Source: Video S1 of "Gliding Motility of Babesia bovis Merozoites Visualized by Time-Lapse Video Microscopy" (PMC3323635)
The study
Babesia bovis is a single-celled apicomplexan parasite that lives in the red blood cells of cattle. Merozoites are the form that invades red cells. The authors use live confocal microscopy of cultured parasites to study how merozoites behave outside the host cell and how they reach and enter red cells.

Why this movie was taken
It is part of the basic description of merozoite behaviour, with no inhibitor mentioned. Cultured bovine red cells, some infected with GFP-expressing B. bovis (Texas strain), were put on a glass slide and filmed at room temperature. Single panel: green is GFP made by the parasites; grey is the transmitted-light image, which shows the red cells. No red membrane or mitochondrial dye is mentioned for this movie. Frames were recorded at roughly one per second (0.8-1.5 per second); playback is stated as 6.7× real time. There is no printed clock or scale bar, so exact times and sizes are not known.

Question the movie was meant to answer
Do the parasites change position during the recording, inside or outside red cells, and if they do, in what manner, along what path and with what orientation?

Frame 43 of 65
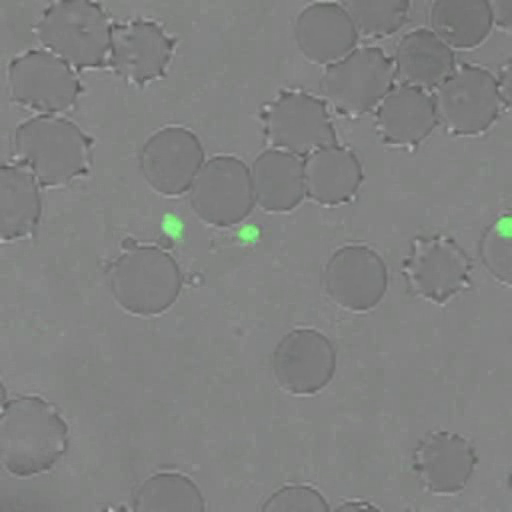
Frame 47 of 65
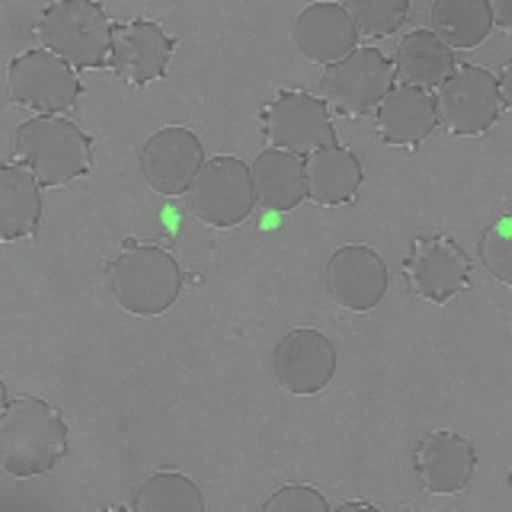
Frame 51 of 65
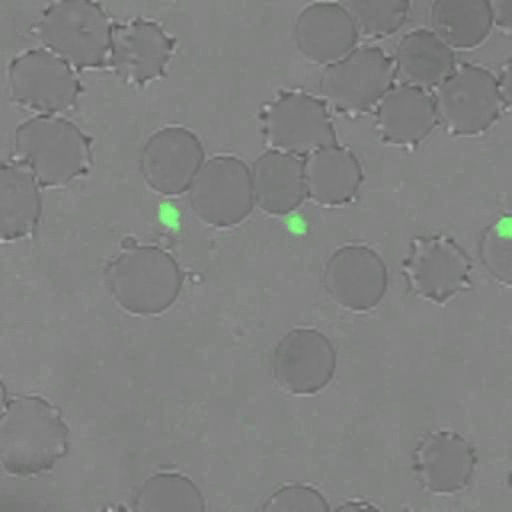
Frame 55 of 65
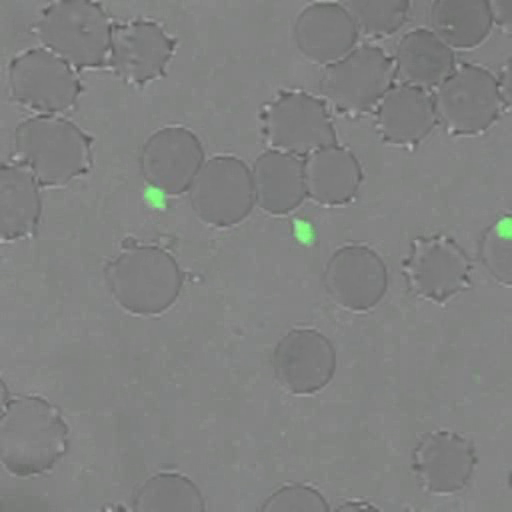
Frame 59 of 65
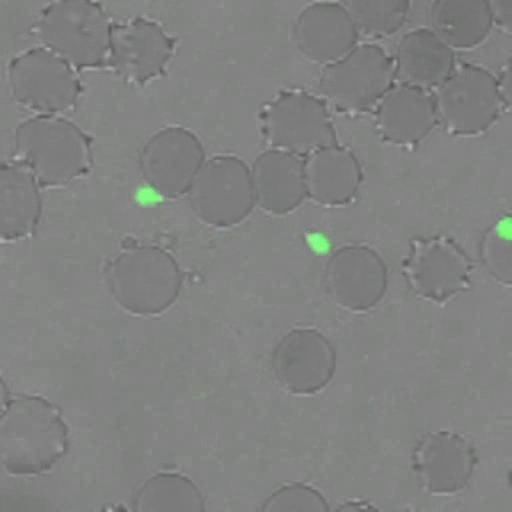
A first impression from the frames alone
A passing merozoite draws out a red-cell rim with its trailing narrow end, stalls, then steps away as the rim recoils. Seen: as the parasite moves past, the rim bulges outward toward its narrow end (about frames 50-54). The parasite nearly stops while the bulge lasts, then moves off at frames 55-56 as most of the bulge is lost. The other chain cells keep their shape. Known: apicomplexan gliding uses an actin-myosin motor acting on surface adhesins, and free B. divergens merozoites deform red cells (PMC6148197). Inference: a rear adhesive tether came under tension and broke, making the red cell a natural force gauge. The load falls on the trailing end of a parasite that is leaving, unlike the front-end push expected in an invasion attempt. The earlier inward push is uncertain because the parasite hides the rim.

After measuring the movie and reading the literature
A leaving parasite tugs the red cell's edge
A Babesia parasite leaving a red blood cell it did not invade pulled the cell's edge outward near its narrow rear end, almost stopped, then moved off as about half of the bulge disappeared; the paper already reports pulling of this kind.

What could not be tested comes first: this movie has no membrane dye, apical marker, fast imaging or inhibitor, so the cause of the pull and the existence of a tether are untested.

After two merozoites leave their host cell, one glides along a chain of uninfected red cells, touches the lower rim of the third, turns and leaves without invading. I traced the rim in every frame. Beside the parasite it dents by about 2 px in frames 48-49, stands 3.3-3.5 px out in frames 52-54, and drops to +1.1 px in frame 55; resting noise is 0.12 px. At about 0.1 µm/px the bulge is near 0.3 µm. The untouched cell stays flat until reached. The parasite moves 0.4 px between frames 52 and 53, then 5.3 px as the rim falls and 9.6 px next. Its narrow end points back at the cell. But the recoil is local: one sector (75-95°) stays 2-3 px out to the end, and over four sectors only about half the bulge is lost.

The sister does something similar on the first cell: the rim bulges 3.3 px in frames 57-61 while it creeps, and falls as it speeds up, though it has not detached by the last frame. This corrects the statement that other chain cells keep their shape. So the full order is seen in 2 of 5 contacts examined, both in this movie. In Video S2 (1 departure) the rim moves out by about 2 px and falls within about 1 s as the narrow tail comes free, but the trace lies behind the parasite, part may be whole-cell shift, and a stall is not clear. In Video S4 (2 departures) whole corners are drawn out but persist, with no recoil.

Outward pulling, in 5 of 5 contacts, is well supported, most simply by adhesion during gliding. A load at the trailing end is somewhat more likely than not. That the load causes the stall is doubtful: both merozoites also pause without a bulge (focal frames 36-41, sister frames 50-53), and the paper calls pausing normal. The earlier dent leaves room for elastic rebound.

The main point is in the source paper, which says departing, non-invading merozoites visibly pull the red-cell membrane, citing Video S4. B. divergens merozoites are known to slow on contact and regain speed, and red-cell stretch is an established force gauge in malaria work; here no trustworthy force can be given. What is left is a detail, the narrow rear at the pulled rim with partial recoil timed to renewed movement, in two contacts. It is a modest lead.

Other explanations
1. Ordinary stop-and-go gliding that coincides with the bulge (about 40% for the stall). For: pauses without a bulge in both S1 merozoites, and pausing is stated in the paper. Against: same order in 2 of 2 S1 contacts. 2. Elastic rebound or displaced contents after the dent at f48-49, or a lasting shape change (about 15%). For: the dent comes first and the 75-95° sector stays out. Against: bulge peaks beside the narrow end, falls when the parasite leaves; S4 shows plain pulling. 3. Optical or compression artefact from the parasite's edge or halo (about 7% for S1, higher for S2). Against in S1: the 35-55° wedge clear of GFP also moves, the free-cell control is flat, and the offset outlasts the contact. 4. Drift or uneven timing (under 3%). 5. Failed apical invasion attempt (about 10%): broad end leads and points away, but there is no apical marker.

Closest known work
Nearest: PMC3323635, the source (opened): same parasite and same phenomenon, membrane pulled by departing merozoites. PMC6148197 (opened in passages): B. divergens merozoites drag, flip and rotate red cells, slow on contact and regain speed; no rear-end pull or rim recoil in the passages read. PMC11449297 (opened in passages): optical tweezers use red-cell stretch as a force gauge for P. falciparum merozoite attachment (20 pN/µm; 24-36 pN); pulled by a trap, not by gliding. PMC8379152 (keyword search only): nothing relevant beyond the reference. Others seen as abstracts. Left as new: only the detail of the narrow rear end at the pulled rim and the timing of partial recoil with renewed movement, in 2 contacts.

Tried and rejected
Single-ray rim tracing was unstable where GFP or neighbours lie on the ray; replaced by wedges. The lower cell as control failed to trace (sd 4-5 px). First-cell value at f62 (-3.1 px) is a tracing error. Shared timing of the two parasites tested and rejected. Automatic S2 parasite position mixed in the halo; the a check position is coarse. S4 green tracking was patchy, so S4 is judged by eye. Force estimate rejected. The clean 'stall and recoil in three contacts' claim was withdrawn: S2 shows no clear stall.

